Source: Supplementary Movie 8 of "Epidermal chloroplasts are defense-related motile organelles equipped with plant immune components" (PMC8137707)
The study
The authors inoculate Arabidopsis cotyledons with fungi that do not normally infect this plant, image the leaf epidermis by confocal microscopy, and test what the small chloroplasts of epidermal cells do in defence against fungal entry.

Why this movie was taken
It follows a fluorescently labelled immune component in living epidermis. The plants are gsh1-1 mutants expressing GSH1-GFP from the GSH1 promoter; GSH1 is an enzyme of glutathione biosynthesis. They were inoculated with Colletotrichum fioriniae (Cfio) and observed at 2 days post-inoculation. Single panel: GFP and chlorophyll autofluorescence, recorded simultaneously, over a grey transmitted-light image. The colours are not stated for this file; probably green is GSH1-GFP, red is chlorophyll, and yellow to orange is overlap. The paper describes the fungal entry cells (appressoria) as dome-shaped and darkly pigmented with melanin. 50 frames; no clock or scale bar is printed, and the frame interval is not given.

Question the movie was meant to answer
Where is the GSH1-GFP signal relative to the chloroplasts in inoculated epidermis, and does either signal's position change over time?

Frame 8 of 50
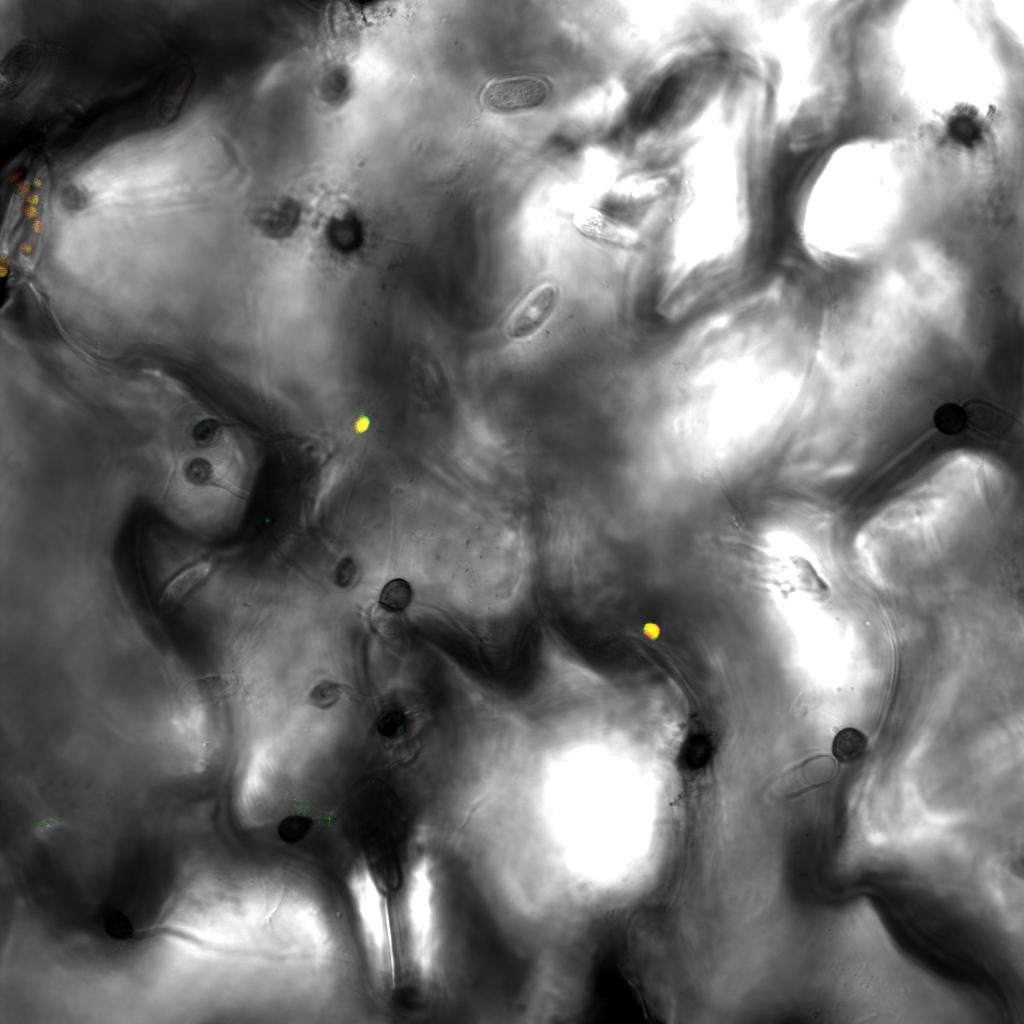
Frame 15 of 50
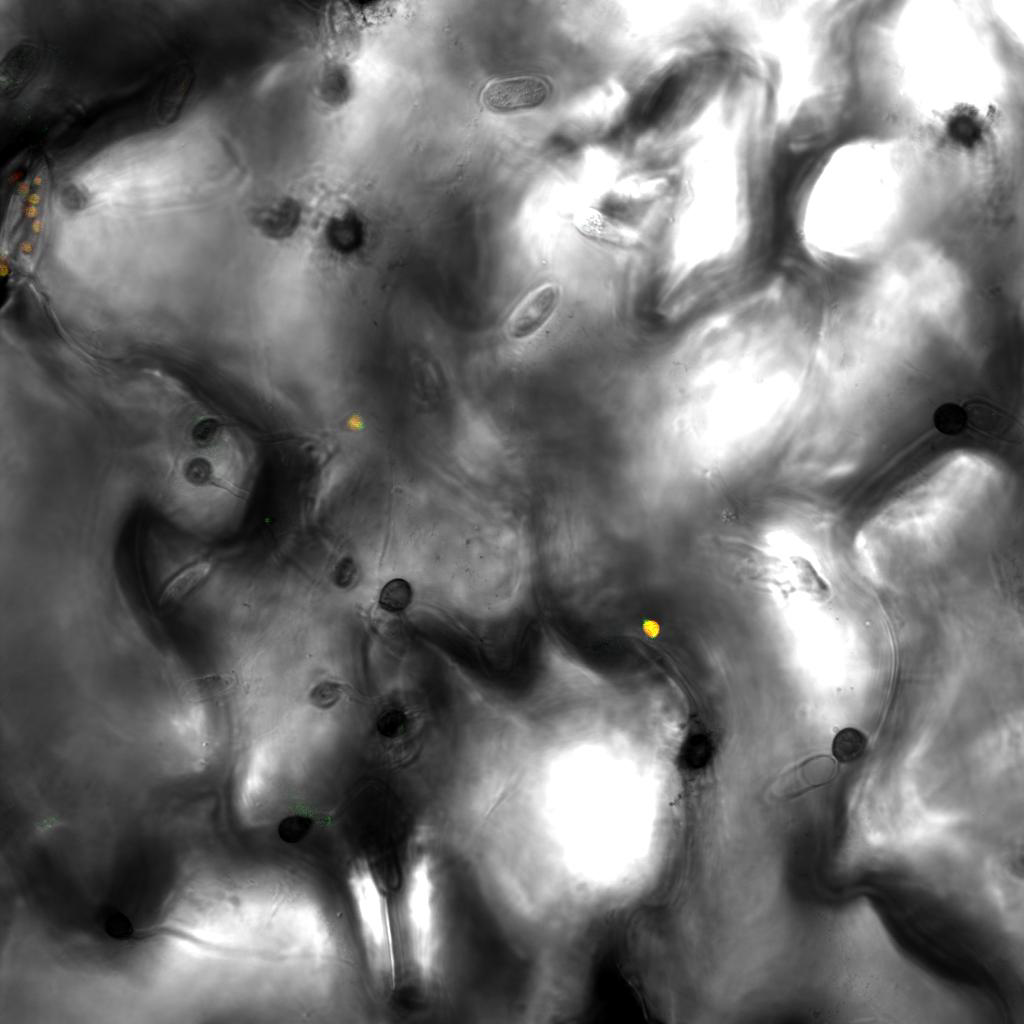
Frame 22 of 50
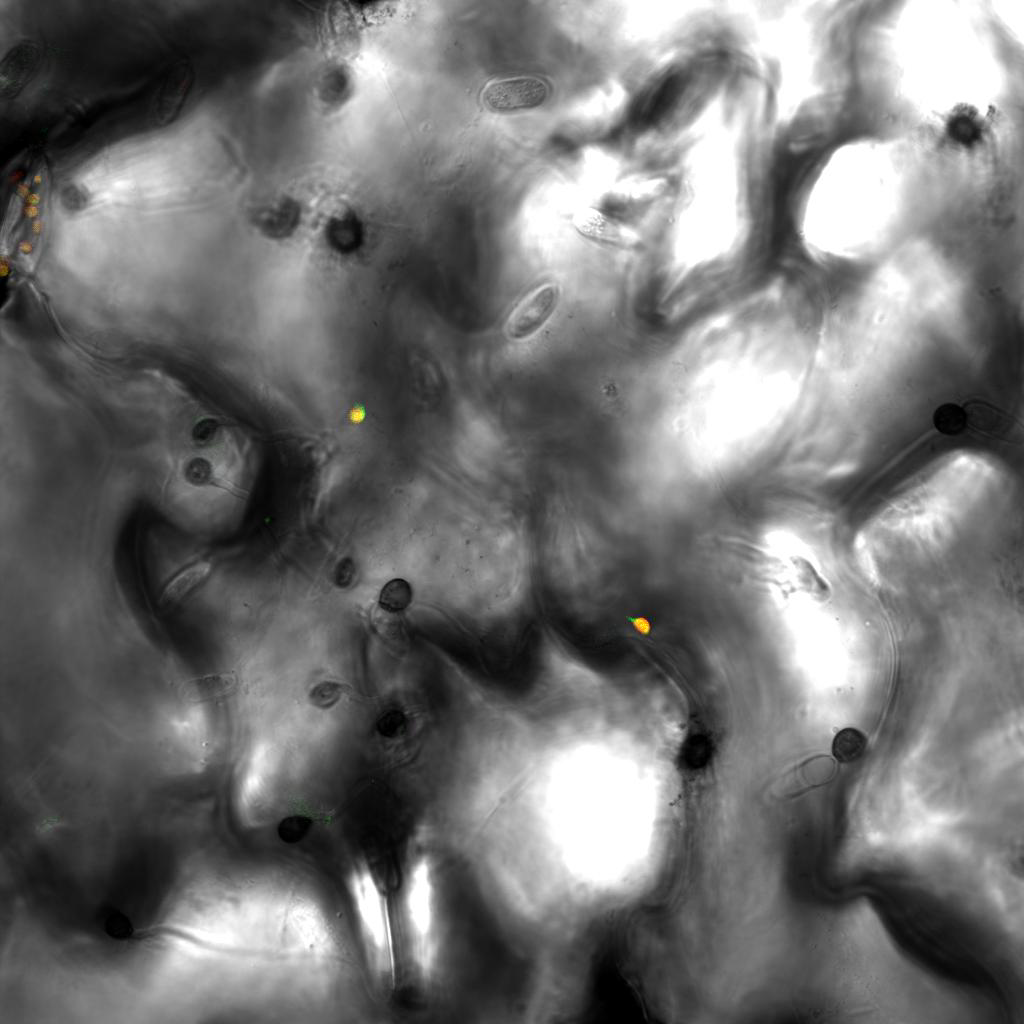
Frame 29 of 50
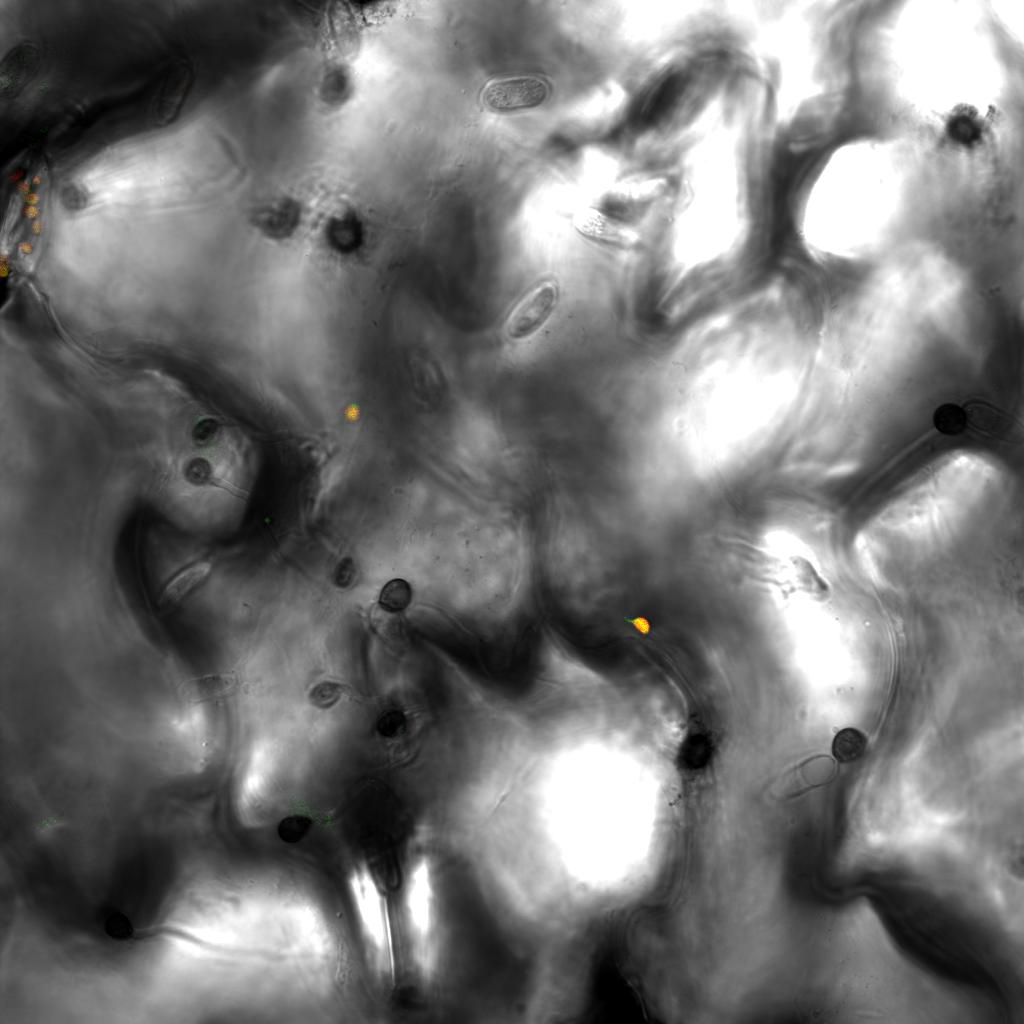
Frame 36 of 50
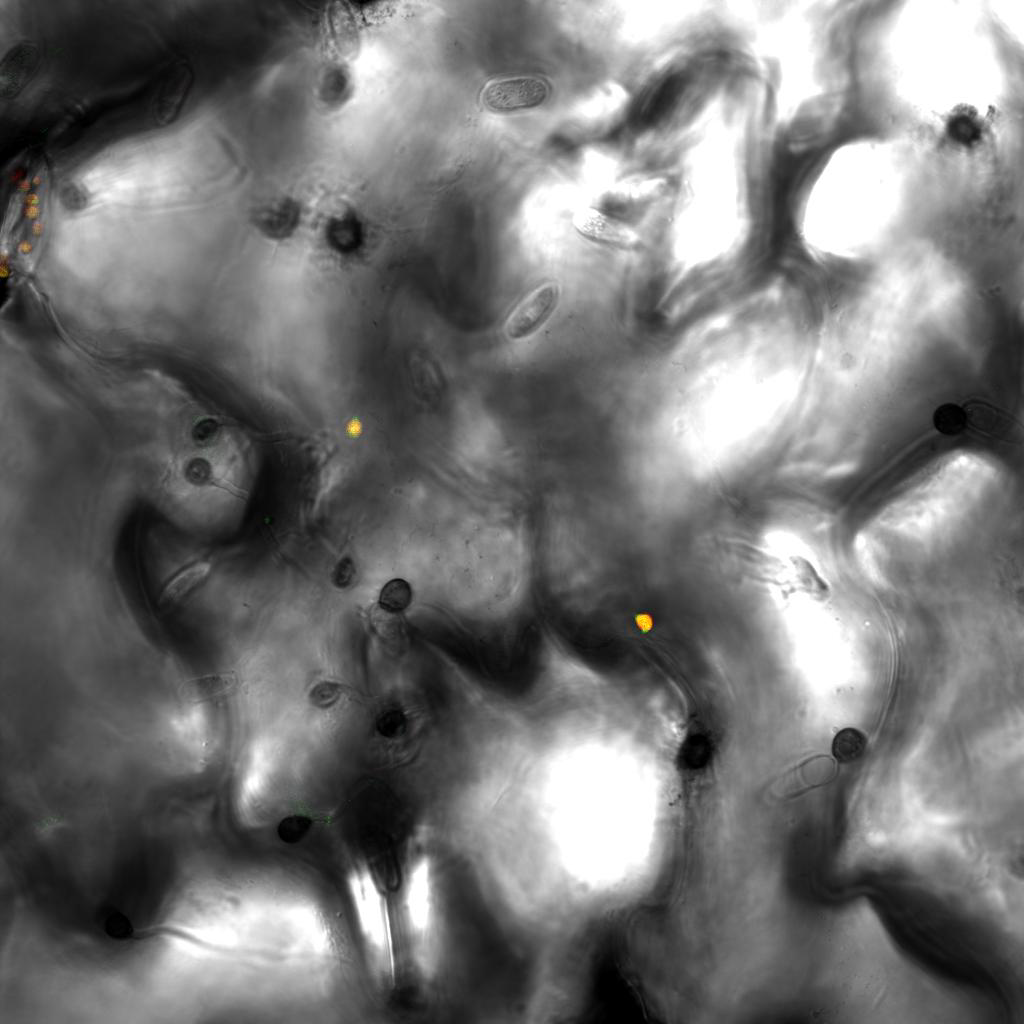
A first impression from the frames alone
GSH1-GFP enters a transient, chlorophyll-free stromule, and the chloroplast body shifts toward the tip before the tail is longest. Seen: a GFP-only point appears, narrows to a slender tail longest near frames 25-26, and is gone by about 36. Most of the body's displacement toward the tip comes at about frames 16-23, before peak length; the body then nearly stops while the tail persists. Inference: a tip pulling the body would more naturally extend first, so this order suggests that body and tip are drawn together by one cytoskeletal track, or that the tail is drawn out as the body arrests. Established: GSH1 has been reported in stromules, and stromule-directed chloroplast movement is known in Nicotiana. The order of body shift and elongation in an epidermal chloroplast near a fungus is the part worth a second look.

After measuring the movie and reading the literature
A brief tail moves together with its chloroplast
In one small chloroplast in the skin of a fungus-challenged leaf, a thin tail carrying a glutathione-making enzyme appears briefly while the chloroplast shifts toward its tip, but this one flat recording cannot show whether the body or the tip goes first.

The tests that would settle this are missing: there is one measurable chloroplast, one optical section, no frame interval and no cytoskeleton marker, and none can be supplied from the paper's movies. The claim kept is narrow: in 1 of 1 measurable chloroplast a stromule (a thin stroma-filled tube) appears briefly while the chloroplast body shifts in its direction.

The tail is seen. On the lower-right chloroplast a GFP-positive, chlorophyll-free point appears by frame 16, reaches about 15 px beyond the body at frame 26, and is lost at frame 36. The same detector mostly finds a 2-4 px rim outside the event. Drift is small and no frame is repeated.

It is also seen that the first body excursion (11.3 px by frame 23) mostly precedes peak length. In support of the first reader, the body had already moved about 6 px between frames 13 and 16, when the protrusion was barely beyond the rim. Against, at frames 16-17 the tip stepped twice as far as the body, one frame before the largest body jump. That tip lead holds in 1 of 2 excursions; in the second, at frames 27-31, both start together. Steps of tip and body correlate best at zero lag (r=0.78), with a weak tip-first value (r=0.40, p=0.04 uncorrected) and nothing for body-first. At a stricter threshold tip-first (0.56) slightly exceeds zero lag (0.49). I read this as coupled motion with undecided order.

Focus limits everything. GFP relative to chlorophyll falls from 0.86 to 0.54 at the frames of greatest length, the tip is lost there at a stricter threshold, and the organelle later leaves focus. Sharpness of some landmarks also changes. A tilt into the slice remains possible (about 0.2 as sole cause). A second chloroplast gave only a short nub, trailing once and leading later.

The inoculated GSH1-GFP stack shows long stromules; the water stack showed none in four frames viewed. Neither tests timing. The source paper reports GSH1-GFP in stromules in Figs 5 and 6a, with examples in Supplementary Fig. 8, but I found no plot of this sequence. The nearest paper, in Nicotiana, measured the coupling of stromule direction and chloroplast movement and left open whether stromules drive or guide.

Verdict (inference): one further example of a known behaviour. Cause, leader and any link to the fungus are untested.

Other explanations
1) Pre-existing stromule tilts into the slice. FOR: GFP/chlorophyll falls to 0.54 at greatest length; tip lost at a higher threshold; green cap appears on another side from 36; the body leaves focus at 47; nearby wall sharpness changes later in the movie. AGAINST: margin is drawn into a point over frames 15-18. Needs a z-series; cannot be run. About 0.2 as sole cause; likely distorts the length curve anyway.
2) Tail drawn out as the body arrests. FOR: length rises at 23-26 as the body stops. AGAINST: of 5.5 px gained, about 4 px is tip advance and 1.6 px body-front retreat; length does not rise when the body recedes at 31-35. About 0.05.
3) Tip and body carried by one track or streaming. FOR: coupling near zero lag. AGAINST: one-frame tip lead in 1 of 2 excursions, weak. Not separable from the best explanation without cytoskeleton markers, and counted within it.
4) Compression or channel offset. AGAINST: 15 px tail against a 2-4 px rim. Below 0.02.

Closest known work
PMC5815851 (opened), nearest: N. benthamiana epidermis; stromule direction and chloroplast movement correlate (circular r 0.76, 33 pairs, DMSO control); body movement on stromule retraction is shown; driving or guiding is left open. Same: transient stromule, body shift in its direction. Differs: species, stroma marker, many organelles, cytoskeleton markers. Left as new here: only one example in Arabidopsis with GSH1-GFP and fungus.
PMC10726010 (opened in part): Arabidopsis plastid, stromule and ER behaviour; no GSH1 or fungus in the passages read.
PMC8999904 (opened in part): review by H. Irieda on epidermal chloroplasts; says chloroplast movement is mediated by stromules in immunity.
PMC5498514, PMC5995270 (search hits, not opened).
PMC8137707 (source, opened): GSH1-GFP in stromules, still images and fixed stacks.

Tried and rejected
First crop missed the chloroplast; discarded. Colour-only tail detection failed at frames 25-26 because the faint tip is nearly grey; background-subtracted green was used. Drift and repeated frames rejected as causes. Focus was NOT rejected: landmark sharpness varies and the organelle's own ratio changes. Second chloroplast as replicate: green nub about 2-8 px, trailing at frame 8 and leading near 24-26, strong dimming at 10-20; noisy, no usable lag. Significance of the lag rests on 19 autocorrelated steps and several lags tried.

